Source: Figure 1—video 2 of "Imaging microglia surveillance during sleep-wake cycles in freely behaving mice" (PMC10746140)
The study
The authors use a head-mounted miniature two-photon microscope, with EEG/EMG and behavioural video, to image microglia in the somatosensory cortex of freely behaving mice across sleep-wake states and under sleep deprivation, and test the role of norepinephrine signalling.

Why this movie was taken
It is part of the basic demonstration of the imaging method. Microglia express GFP (Cx3cr1-GFP heterozygous mice), shown in grey; no treatment is mentioned. The focal plane is 50–100 µm below the cortical surface. The movie is corrected for sideways (xy) motion; the methods describe stack alignment with the StackReg plugin in ImageJ. It is probably the corrected version of Video 1, a 1 h recording taken at 5 frames per second and shown with 10-frame averaging, but the caption does not say so. Single panel, field of view 220 × 220 µm, scale bar 30 µm. The printed clock runs from 0 to 59 min over 293 frames, about 12 s per frame if evenly spaced. Brain state is not marked.

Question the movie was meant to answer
After xy motion correction, can individual microglia be followed over about an hour in a freely behaving mouse, and what do their cell bodies and processes do?

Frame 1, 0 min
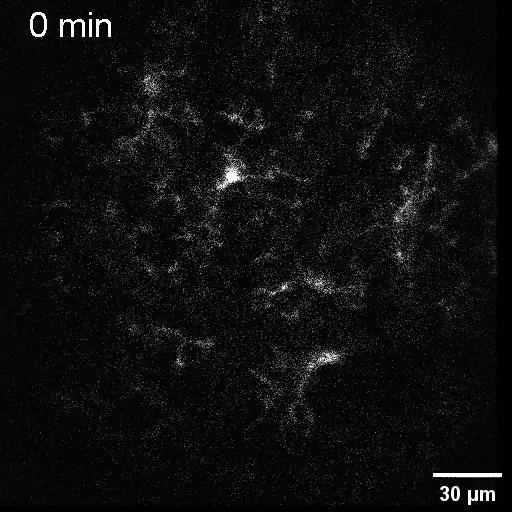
Microglia, the resident immune cells of the brain, are being filmed in the superficial somatosensory cortex of a freely behaving mouse. Each normally keeps a fairly stable cell body and its own territory, which it samples by extending and retracting fine, actin-driven branches. Work in other preparations shows that P2Y12 receptors draw these branches toward injury, whereas tonically active THIK-1 potassium channels support baseline surveillance [PMC5783715], and that norepinephrine, acting through β2 receptors, restrains surveillance during wakefulness [PMC10925421]. GFP expressed from the Cx3cr1 locus fills the cytoplasm, so it reports cell shape, not activity. The recording asks whether the same cells can be followed for an hour, and whether bodies and branches move on different timescales.

At the start the cells look ramified and spaced apart, as expected of surveying microglia, with no cluster or shared convergence that would suggest a local injury response. One compact, GFP-rich soma, roughly 8-10 µm across, sends a thin process about 30 µm outward and a thicker trunk to the opposite side; another bright, elongated cell region continues into a curved branch. Dimmer cell bodies lie around them: one across the field, one at the field edge, one above a faint arbor, and one in a curved arbor between the two brightest cells. They are probably partly outside the thin optical plane. One frame cannot show motility, and brain state is not marked.

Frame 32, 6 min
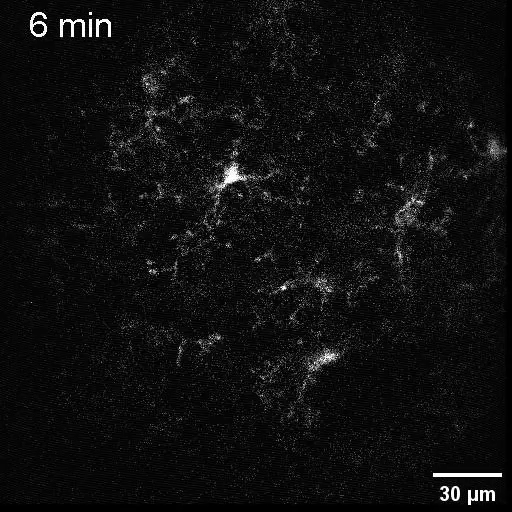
The microglia are holding their cell bodies in place while their branches remodel, the division of labour expected of surveillance: the soma is an anchor and the actin-based processes do the sampling. The GFP-rich soma and the elongated cell region below it keep their positions over 6 min, so the same cells can be followed. The GFP-rich cell withdraws its long lateral process, about 30 µm at first, to about 17-19 µm by 6 min, roughly 2 µm/min. That is close to the 1.6-2.5 µm/min measured for damage-directed branches in awake mouse cortex [PMC6513965]. A second process running just beneath it stays visible, and so does the descending trunk, which favours real retraction over a change of focus.

The cell with the curved arbor does the opposite: from a stub at its lower side it puts out a thin branch that reaches about 9 µm by 4 min and then pauses. Growth in one cell and withdrawal in another, without a common direction, argue against a local injury response. Axial drift, which xy correction cannot remove, may still affect single tips. Nothing here links the remodelling to norepinephrine or brain state.

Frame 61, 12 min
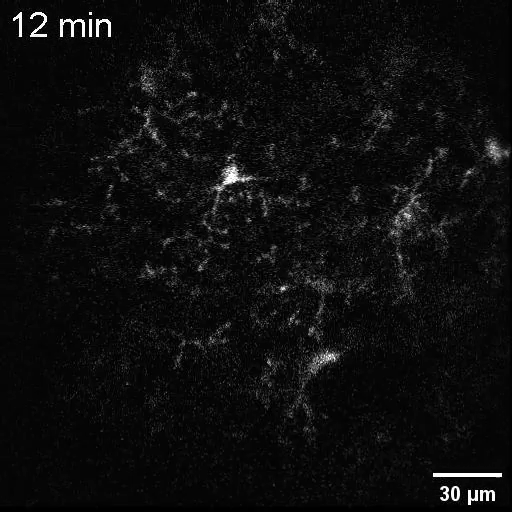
The microglia keep surveying within fixed territories, and the GFP-rich cell now grows one branch while still withdrawing another. Beneath its soma a new branch becomes traceable at about 8 min and reaches roughly 12 µm by 10 min, where it stays; actin assembly would suit this speed, though part of it could be tilt into the plane. Over the same minutes the lateral process goes on shortening, to about 15 µm at 10 min and 12 µm at 12 min, so the withdrawal that began at the start slows but continues. The descending trunk is steady: its path, with a sideways branch, can now be followed for nearly 40 µm and gives the finer branches a lasting base.

Between the two brightest cell regions, the thin branch from the curved arbor lengthens more slowly, from about 9 µm to 12-14 µm. Small fragments lie ahead of it, but a gap still separates them from its tip at 12 min, so they may belong to the elongated cell. Gains and losses remain scattered between cells, with no sign of a shared injury cue.

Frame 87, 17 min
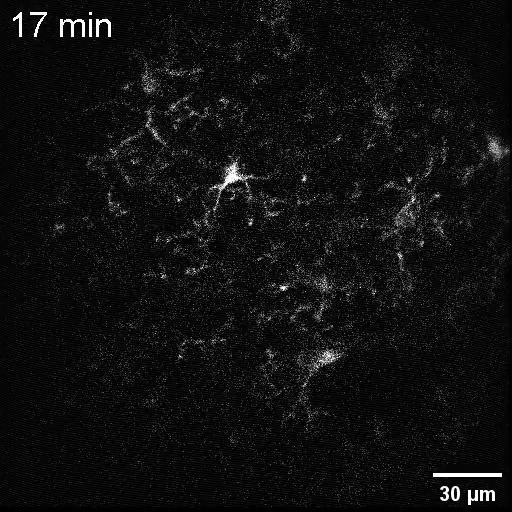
The microglia go on remodelling branches around fixed somata, and in the GFP-rich cell withdrawal gives way to extension elsewhere in the same arbor. Its lateral process stops shortening and holds at about 12-14 µm. Meanwhile the sideways branch of the descending trunk advances by about 5 µm between 11 and 16 min, and the trunk's far end begins to curve back, its tip moving on by a similar amount. Both advances are gradual and outlast many frames, which fits actin-driven outgrowth along an established trunk better than a sudden focus change. The branch beneath the soma thickens without lengthening; by 16-17 min a GFP-rich spot lies beyond its visible end and may be its tip or another process crossing the plane.

The thin branch between the two brightest cell regions keeps its shaft, but its root beside the curved arbor grows faint as the arbor's own body dims. That cell is probably slipping out of the optical plane, so the gap at its root is not evidence of retraction. No shared direction emerges among neighbouring cells.

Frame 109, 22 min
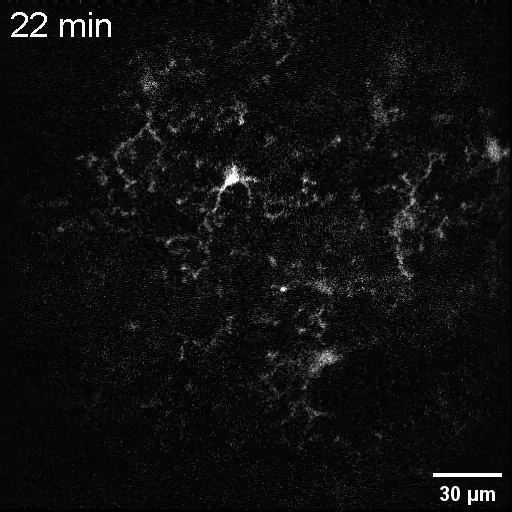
The neighbour across the field now makes the clearest change: it shortens and consolidates its lower branch. At 17-20 min this branch can be followed from the soma to a hooked far end, roughly 28 µm in all; between about 20 and 22 min the hook is lost, the branch ends near 22 µm, and its shaft becomes thicker and richer in GFP. Retraction of the distal part, with cytoplasm drawn back into the shaft, would explain both changes. A tilt of the branch into the plane could brighten it too, but does not easily explain the lost end.

The GFP-rich cell keeps its descending trunk and goes on bending the far end of that trunk into an arc. The arching branch beneath its soma stays near 12 µm while the spot beyond its end disappears by 18 min, and a faint tip beyond it is visible by 22 min. The lateral process stays at 12-14 µm. Beside it a curved fragment, forming since about 12 min, lengthens and hooks. On the trunk side, a thin branch ending in a GFP-rich bead is now traceable. Neither soma migrates, and branches show no shared target.

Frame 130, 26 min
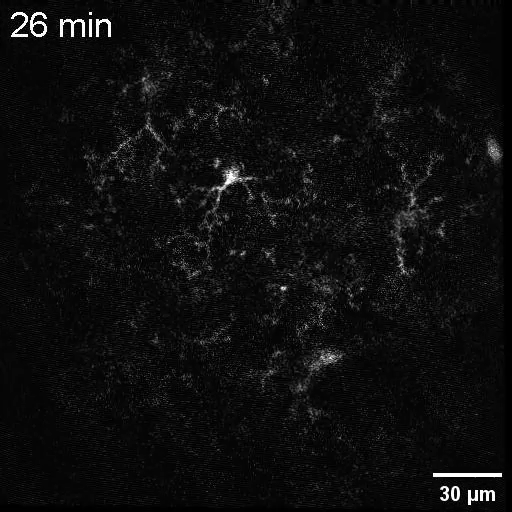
The microglia keep surveying from fixed somata, and the GFP-rich cell adds a short twig to a branch it already had. The thin side branch that leaves the base of its descending trunk and ends in a bead, about 20 µm away, was faintly traceable before 22 min; it now becomes brighter along its length without its tip advancing, so this is thickening or a slight focal change and not outgrowth. In the angle between this branch and the trunk, a new twig appears near 25 min and is about 7 µm long by 26 min. It arises while the branches on either side look the same, so actin-driven sprouting is likely.

The neighbour keeps its lower branch at about 20-22 µm and gains a second upper arm, roughly 10 µm long and clear by 24-26 min, which turns its upper arbor into a fork. Extension below has stopped there while exploration continues above. The field is slightly dimmer at 26 min as the brain moves, so late losses cannot be read as retraction.

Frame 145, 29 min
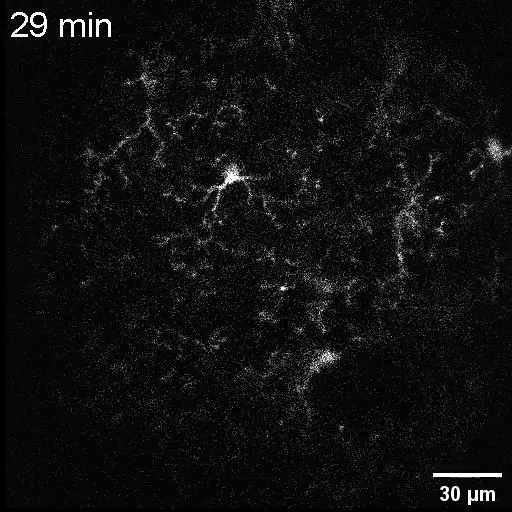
The GFP-rich cell now extends a branch from the middle of its descending trunk, on the side away from its arc. GFP-filled beads had been sitting along this route since about 22 min; by 27-28 min they are joined to the trunk by a continuous, gently curved process about 15 µm long with a bead at its end, and at 29 min it is fainter but still traceable. Growth from the trunk to meet existing process fragments would explain this, although a thin branch tilting into the plane could look the same. The twig that sprouted near 25 min persists. The curved far end of the trunk now closes most of an arc, after lengthening gradually since about 10 min.

The cell with the forked arbor begins to withdraw one arm: about 28 µm long at 26 min, it ends nearer 22 µm at 29 min, while its sister arm stays. The neighbour across the field keeps its lower branch at about 20 µm; the faint line beyond its tip lies in diffuse signal and does not advance, so it is weak evidence for probing. No shared target emerges.

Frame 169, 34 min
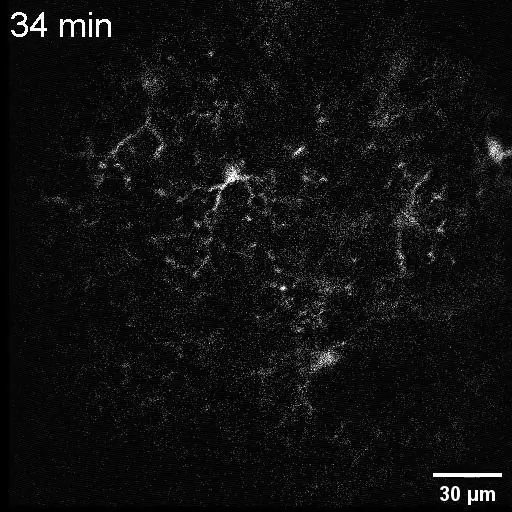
The microglia keep sampling from fixed somata, with most change at the ends of branches. The GFP-rich cell keeps its long descending trunk, which was already in place at 29 min; trunk and curved far end together can be followed for about 50 µm once several frames are considered, and brief breaks along it at 32-33 min look like loss of signal. The 15 µm branch on its other side fares worse: it comes apart into fragments by 34 min, which fits a transient probe, though loss of focus is possible. The lateral process stays near 13 µm.

In the forked arbor, the shortening arm becomes hooked, and its end thickens and fills with GFP by 33-34 min while its length falls to about 20 µm. Cytoplasm gathering at a withdrawing tip would look like this. The neighbour across the field holds its lower branch at about 20 µm.

Between that neighbour and the GFP-rich cell, a compact GFP-rich bead, present since about 26 min, stretches into a segment about 6 µm long by 34 min, perhaps a process crossing the plane. No branches converge on it.

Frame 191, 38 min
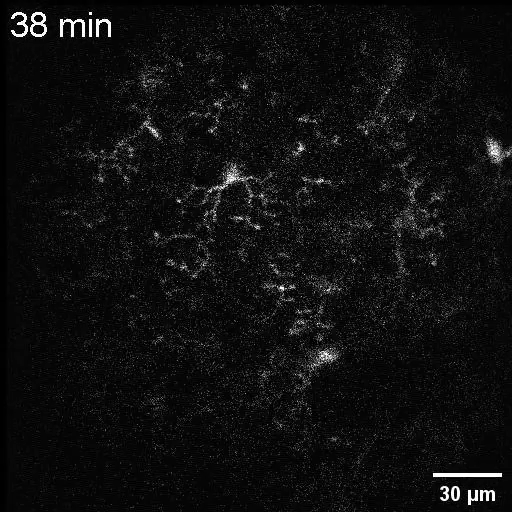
The cell with the forked arbor now makes the clearest retraction so far. One arm shortens steadily from about 20 µm at 34 min to about 10 µm at 38 min, roughly 2-3 µm/min, and as it shortens its stub becomes thicker and richer in GFP. The sister arm beside it keeps its length, and the fork stays sharp, so the cell is withdrawing one branch, with its cytoplasm probably drawn back into the stub; tilt out of the plane would thin and dim the arm instead.

The GFP-rich cell keeps its trunk, the arc at the trunk's end and the fine sideways branch above it, all already there at 34 min. It also rebuilds the region beneath its soma: a GFP-rich spot becomes a segment about 11 µm long by 38 min, and the descending branch there, held near 12 µm since about 10 min, begins to reach toward it. Extension and withdrawal thus run side by side in neighbouring cells with no shared target.

The dimmer lower branch of the neighbour across the field at 38 min is not evidence of withdrawal, since it was clear just before.

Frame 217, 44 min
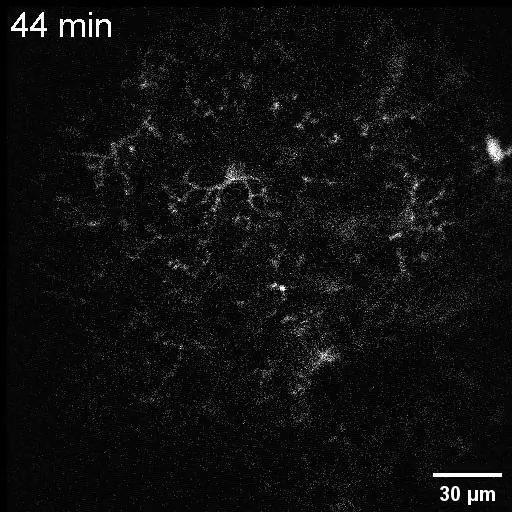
The GFP-rich cell now elaborates the beaded side branch at the base of its trunk. Its end, about 22 µm out for the last half hour, swells near 40 min, forks by 41 min, and at 44 min carries upturned and downturned arms at 25-26 µm. This slow advance with forking looks like actin-driven local branching. The rest of the arbor is more stable than single frames suggest: the arc and the fine sideways branch can both still be followed through 44 min. The 11 µm segment beneath the soma breaks into beads.

The forked arbor finishes its withdrawal, leaving a blunt stub of about 8 µm beside an intact sister arm. The neighbour across the field shows a small bulge where its lower branch leaves the soma, which has become a stub of about 5 µm by 44 min.

The GFP-rich soma dims while the field-edge soma brightens and a blurred cell body rises into view near the neighbour, so the optical plane is shifting slightly in depth. The short segment between cells fades by 44 min, perhaps for that reason. A compact spot on the curved arbor's process stays bright, and no branches converge on it.

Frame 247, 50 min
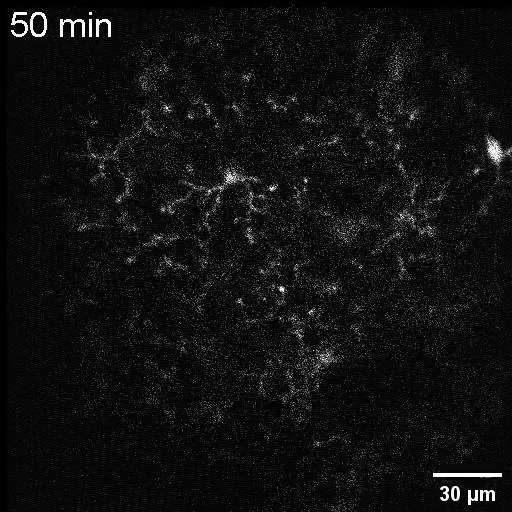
The neighbour across the field now sends out a new process, the clearest outgrowth so far. From the stub of about 5 µm at 44 min, beside the root of its lower branch, a straight process advances to about 11 µm at 47 min and 15 µm at 49-50 min, near 2 µm/min. Its tip moves steadily forward into space where no fragments lay, and the lower branch beside it barely changes, so actin-driven extension is much more likely than a focus change.

The GFP-rich cell extends too. The descending branch opposite its trunk goes from about 20 µm at 44 min to roughly 28 µm by 47-48 min and stays there; a GFP-filled fragment already lay on this route, so part of the gain may be the two joining. The beaded side branch keeps reaching outward, from about 26 to 30 µm, as its hooked end straightens. The arc grows faint from about 48 min, together with the cell's soma, so this loss may be one of focus.

These branches head in different directions, with no convergence on a common target.

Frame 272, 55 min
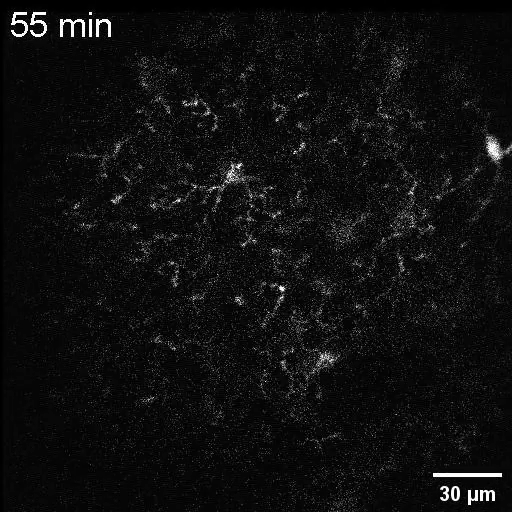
The microglia keep their somata fixed, and the field-edge cell now sends a process toward the neighbour across the field. At about 52 min it is a stub of some 6 µm with a bright tip; it reaches about 14 µm by 54 min and 16 µm by 55 min. A second, longer process of the same cell was already visible by about 48-51 min. The two therefore did not appear together, and the stepwise advance of the first favours growth, although this cell is also coming further into focus.

The GFP-rich cell goes on lengthening its beaded side branch, now about 33 µm and nearly straight, at an average of roughly 0.6 µm/min since 39 min. Its descending branch stays at 28 µm while the end spreads into twigs around 54-55 min, consistent with probing from a longer-lived shaft. The neighbour's new process holds at about 15 µm.

The compact spot on the curved arbor's process carries a curved tail about 18 µm long. The tail was already traceable before 50 min and now brightens, so it is probably a branch leaving a swelling or branch point and coming into better focus. The separate changes still share no target.

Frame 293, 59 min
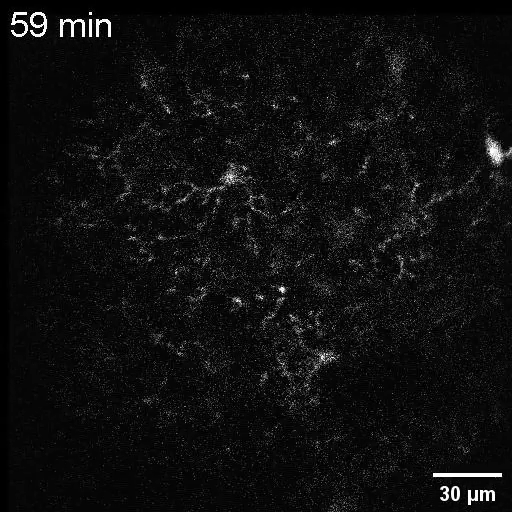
The microglia end the hour with their somata in place, and two neighbouring arbors seem to meet. The process of the field-edge cell goes on extending, to about 17-18 µm by 57 min, and by 58.5-59 min a weak but continuous line joins it to an arm of the neighbour across the field, where a gap had been. They may be touching or only overlapping in one optical plane. Microglial branches usually tile without overlap, and in culture their contacts are mostly brief, suggesting repulsion [PMC12157663]; the movie ends too soon to see whether these separate. The neighbour's newer process keeps its 15 µm shaft and acquires a faint bent end.

The GFP-rich cell keeps its beaded side branch at about 35 µm. The far half of its descending branch grows faint after 57 min, while a side arm from the upper shaft becomes a continuous process about 15 µm long; an arm was already there earlier, so tilt could contribute. The spot on the curved arbor keeps its tail.

Individual microglia can therefore be followed for an hour, with stable bodies, minute-scale branch remodelling and no shared target. Fine lengths remain limited by axial movement, and nothing here identifies brain state or norepinephrine effects.

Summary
Cortical microglia survey the tissue by keeping the cell body in place while actin-driven branches extend and retract. Cytoplasmic GFP reports cell shape here, not activity. From 0 to 59 min the GFP-rich soma and the elongated cell region stay within about 1.5 µm of their positions, while branches change within minutes. The GFP-rich cell withdraws its lateral process from about 30 to 12 µm by 12 min. On the trunk side, a beaded side branch holds near 22 µm, forks by 41 min and lengthens to about 35 µm. A branch beneath its soma appears at 8-10 min, waits at 12 µm and reaches 28 µm by 47-48 min. A forked neighbour withdraws one arm from about 20 to 8 µm between 34 and 41 min. The neighbour across the field grows a new 15 µm process from 44 to 50 min. Branches show no shared target, which argues against a local injury response.

Fine lengths are uncertain because the optical plane shifts in depth: over the hour the GFP-rich soma loses nearly half its signal, the field-edge soma brightens and a blurred cell body appears. Thin branches often vanish from single frames while still present, so brief gaps are not retraction.

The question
The movie answers this partly. It clearly shows that individual microglia can be followed for about an hour: the same somata are recognisable throughout, with no visible migration. Registration removes shared sideways drift of roughly 10-13 µm, and the fixed spacing between cells supports stable somata.

Processes remodel over minutes, best shown by the forked arbor's retraction and the neighbour's outgrowth, each near 2 µm/min while adjacent branches hold. Individual tips elsewhere are less secure. Brain-state effects and norepinephrine effects are not answered.

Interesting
1. The GFP-rich cell's trunk lasts the hour while its finer ends turn over. Microglia may keep scaffolds and probe from them; other work describes thick processes containing actin and microtubules and thin, actin-rich filopodia [PMC13137944]. Confidence is moderate, since thin twigs leave the focal plane more easily. Repeated z-stacks with both reporters would test this.

2. The withdrawing arm grows thicker and brighter as it shortens (33-41 min), as if its cytoplasm were pulled back into the stub. Confidence in the shortening is high, in the mechanism low. Volumetric imaging would show whether GFP is conserved.

3. A field-edge process and a neighbour's arm join into one line at 58.5-59 min. This could be contact between territories or overlap in projection. Confidence is low; a longer z-resolved recording would show whether the branches touch and then repel.

4. The elongated cell region curves along a dark, branch-poor zone throughout. This could be a vessel with an associated microglial cell, or simply shading or tissue outside the plane. Confidence is low. Intravascular dextran would reveal a vessel.

